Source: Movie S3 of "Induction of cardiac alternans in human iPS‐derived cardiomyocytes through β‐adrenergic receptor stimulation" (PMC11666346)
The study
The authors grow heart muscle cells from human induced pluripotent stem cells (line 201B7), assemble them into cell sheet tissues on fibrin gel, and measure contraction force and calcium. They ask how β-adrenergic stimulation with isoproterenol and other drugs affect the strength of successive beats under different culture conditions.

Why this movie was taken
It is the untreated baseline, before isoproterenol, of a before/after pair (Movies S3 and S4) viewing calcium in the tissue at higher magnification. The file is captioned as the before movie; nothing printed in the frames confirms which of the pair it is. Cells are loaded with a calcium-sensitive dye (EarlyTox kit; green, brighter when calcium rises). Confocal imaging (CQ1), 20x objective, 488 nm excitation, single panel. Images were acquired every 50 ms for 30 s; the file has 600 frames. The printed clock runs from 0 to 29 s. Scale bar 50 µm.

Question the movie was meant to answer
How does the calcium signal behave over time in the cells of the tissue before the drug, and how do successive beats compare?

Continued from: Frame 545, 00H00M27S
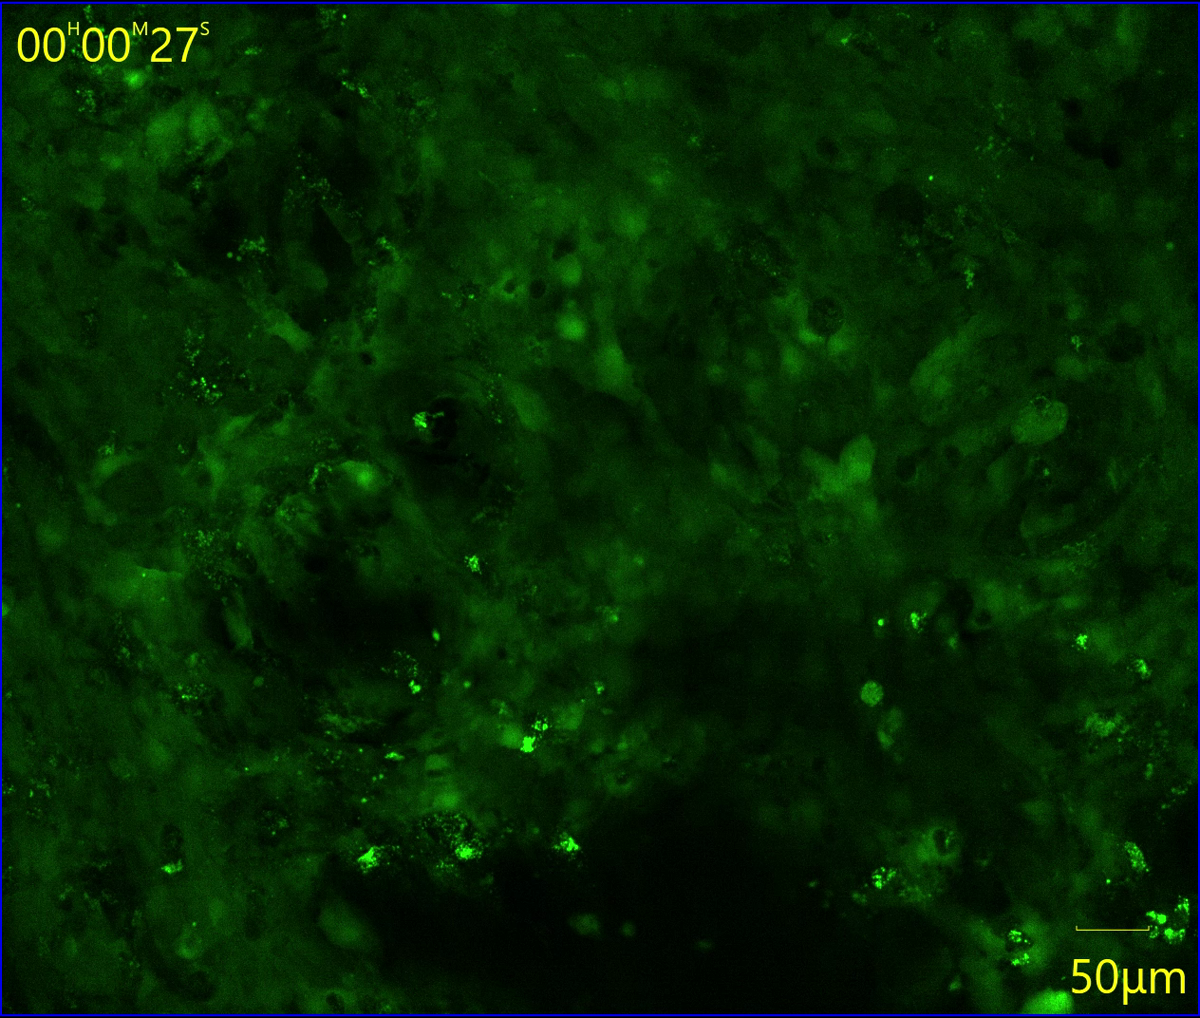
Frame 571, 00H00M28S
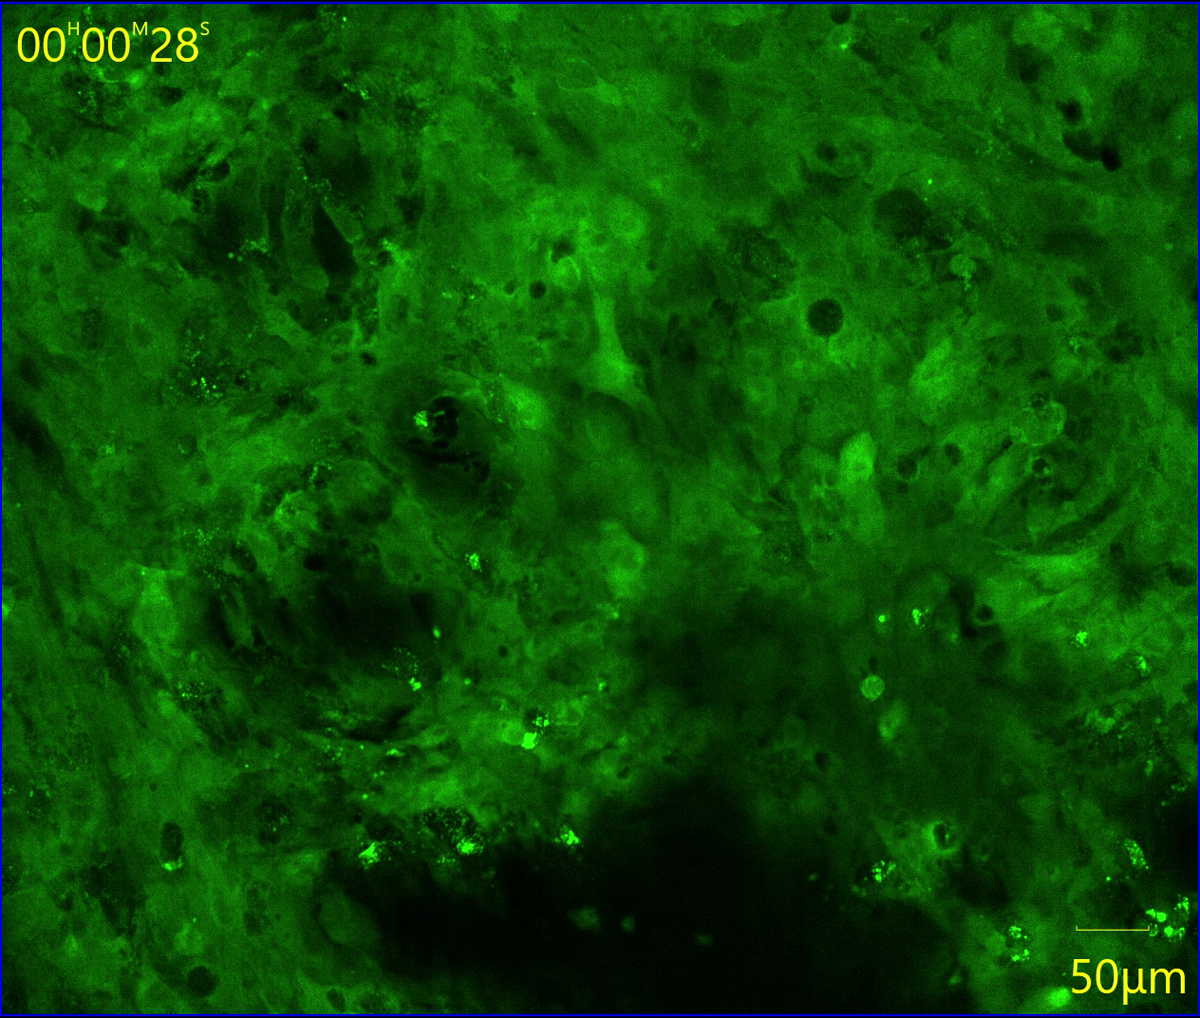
The cardiomyocytes finish clearing their fourteenth calcium transient, rest, and fire a fifteenth about two seconds later. Cytosolic signal collapses to near its floor within about 0.2 s, and nuclei-sized spots fade over the next quarter second. The floor then stays flat for roughly 0.9 s, right up to the next beat. The sheet shows no upward creep beforehand, as pacemaking cells can when their stores leak late in diastole. That fits a trigger arriving from beyond the field, though a rise too small for the dye is possible.

The sheet then relights within about 0.1 s and this frame is its peak: central spots are swallowed by cytosol, a cell between the centre and the gap shows a lit ring around a dimmer middle, and the upper cell of the central pair leads. The dark granular cell sits out.

Intervals of 2.05 s make the rhythm and decay highly repeatable. The fifteenth peak stands about 15% below the second after an even decline, probably bleaching, and no odd-even difference has appeared. Movement has gone the other way: granules at the gap's edge now shift nearly 5 µm, about nine times as far as in the second beat.

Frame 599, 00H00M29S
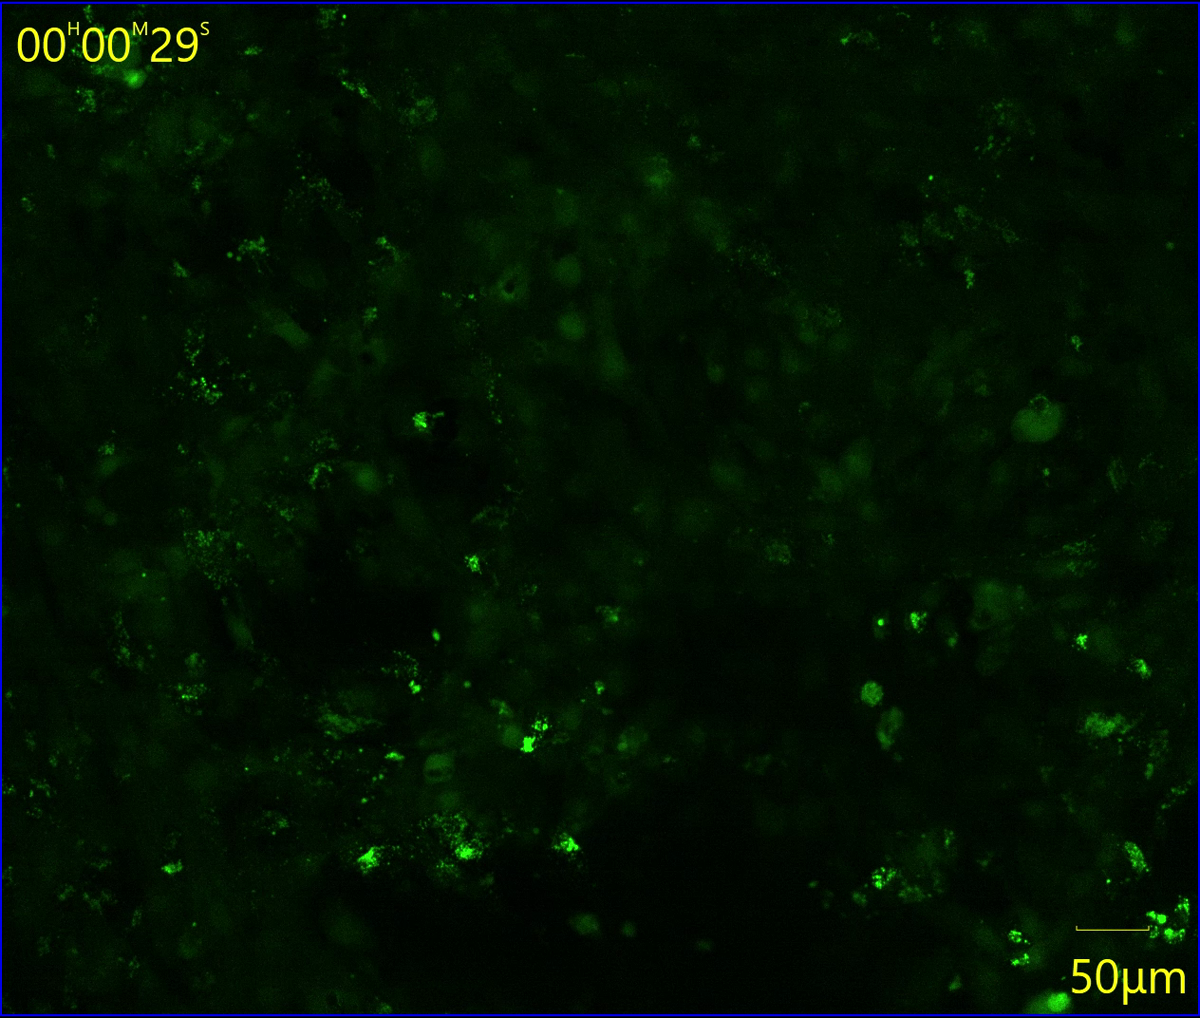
The cardiomyocytes clear their fifteenth calcium transient and return to rest, with no sixteenth beat before the recording ends. Cytosolic signal drops within a quarter second, declines slowly for nearly half a second, collapses almost to its floor within another quarter second, then stays flat without stray flashes. This repeats the earlier decays, so release, lingering entry and removal by SERCA and the exchanger probably remain balanced as before.

Central nuclei-sized spots and both cells of the pair again emerge as the cytosol dims, and the spots fade last. The ring-lit cell between the centre and the gap leaves no clear lingering spot, so its dim middle is weak evidence for nuclear lag. A small cell beside granules near the gap stands out only as its neighbours dim, another late peak.

At baseline, then, the tissue beats as one network every 2.05 s, with repeatable kinetics and a stable resting level. Successive calcium peaks show no strong-weak alternation, only a slow decline that bleaching can explain, although a few single cells release extra calcium on some beats. The contraction that follows each transient has grown steadily, so its strength was not set by transient size alone.

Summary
This sheet of human iPS-derived cardiomyocytes works as an electrically coupled network. In such cells, transients need L-type entry and store release, and SERCA refills the stores (PMC3069979). The recording opened partway down one beat and held fourteen more, 2.05 s apart and steady to a few milliseconds (about 29 per minute). In each beat the whole field lit within about 20 ms and peaked in about 0.1 s, then fell from a spike to a shoulder and collapsed at about 0.9 s. No activation path can be read, because the apparent order of lighting follows camera readout. Round, nuclei-sized spots faded last, and one spot and one cell of the central pair also peaked 0.2 to 0.3 s late. Granules and a dark granular cell barely followed the beat. The resting signal drifted down by about 9%, with no diastolic calcium build-up. Contraction, followed by the movement of granules, grew at every beat. Whether the rhythm is intrinsic or paced is not shown.

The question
Before the drug, calcium cycles regularly and together across the sheet, with full rests. Successive beats match: the peaks fall smoothly by 1-2% per beat, about 15% over fourteen beats, and odd and even beats differ by about 0.1%. The same measure finds a difference of about 40% in the after-drug companion movie, so alternation of that kind would have been seen. Bleaching is the likely cause of the slow fall, since non-beating debris dims by about 20%. A few single cells do vary between beats. Force is not recorded.

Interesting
First, contraction grew about ninefold while the calcium signal shrank: granules at the gap's edge moved 0.5 µm in the second beat and 4.9 µm in the fifteenth, and other clusters also moved more. The growth is well supported, its cause is a guess. Myofilaments may be responding more strongly to the same calcium. Alternatively, the blue excitation light may be relieving an inhibitor: blebbistatin, often used to still such tissue (PMC10487143), is blue-light sensitive (PMC4886532), but nothing here says it was present. Comparing continuous with intermittent light, while measuring force, would test this.

Second, single cells fired local calcium waves during shared beats. One ran along a gap-edge process in the fourth beat at about 150 µm per second, another filled a small cell in the thirteenth, and two cells flared again every few beats. None triggered an extra beat. Local store overload or weak coupling is likely. Ryanodine receptor block, then troponin and connexin-43 staining, would help.

Third, each transient has a spike, a shoulder and an abrupt late drop. Movement is nearly over by half a second, so it does not cause the late drop, and the spike looked similar when the tissue barely moved. Continued calcium entry until repolarisation is a guess; simultaneous voltage imaging with L-type block would test it. The lag of probable nuclei fits slower nuclear transients fed from the cytoplasm in mouse myocytes (PMC4405540), but a nuclear stain is needed.

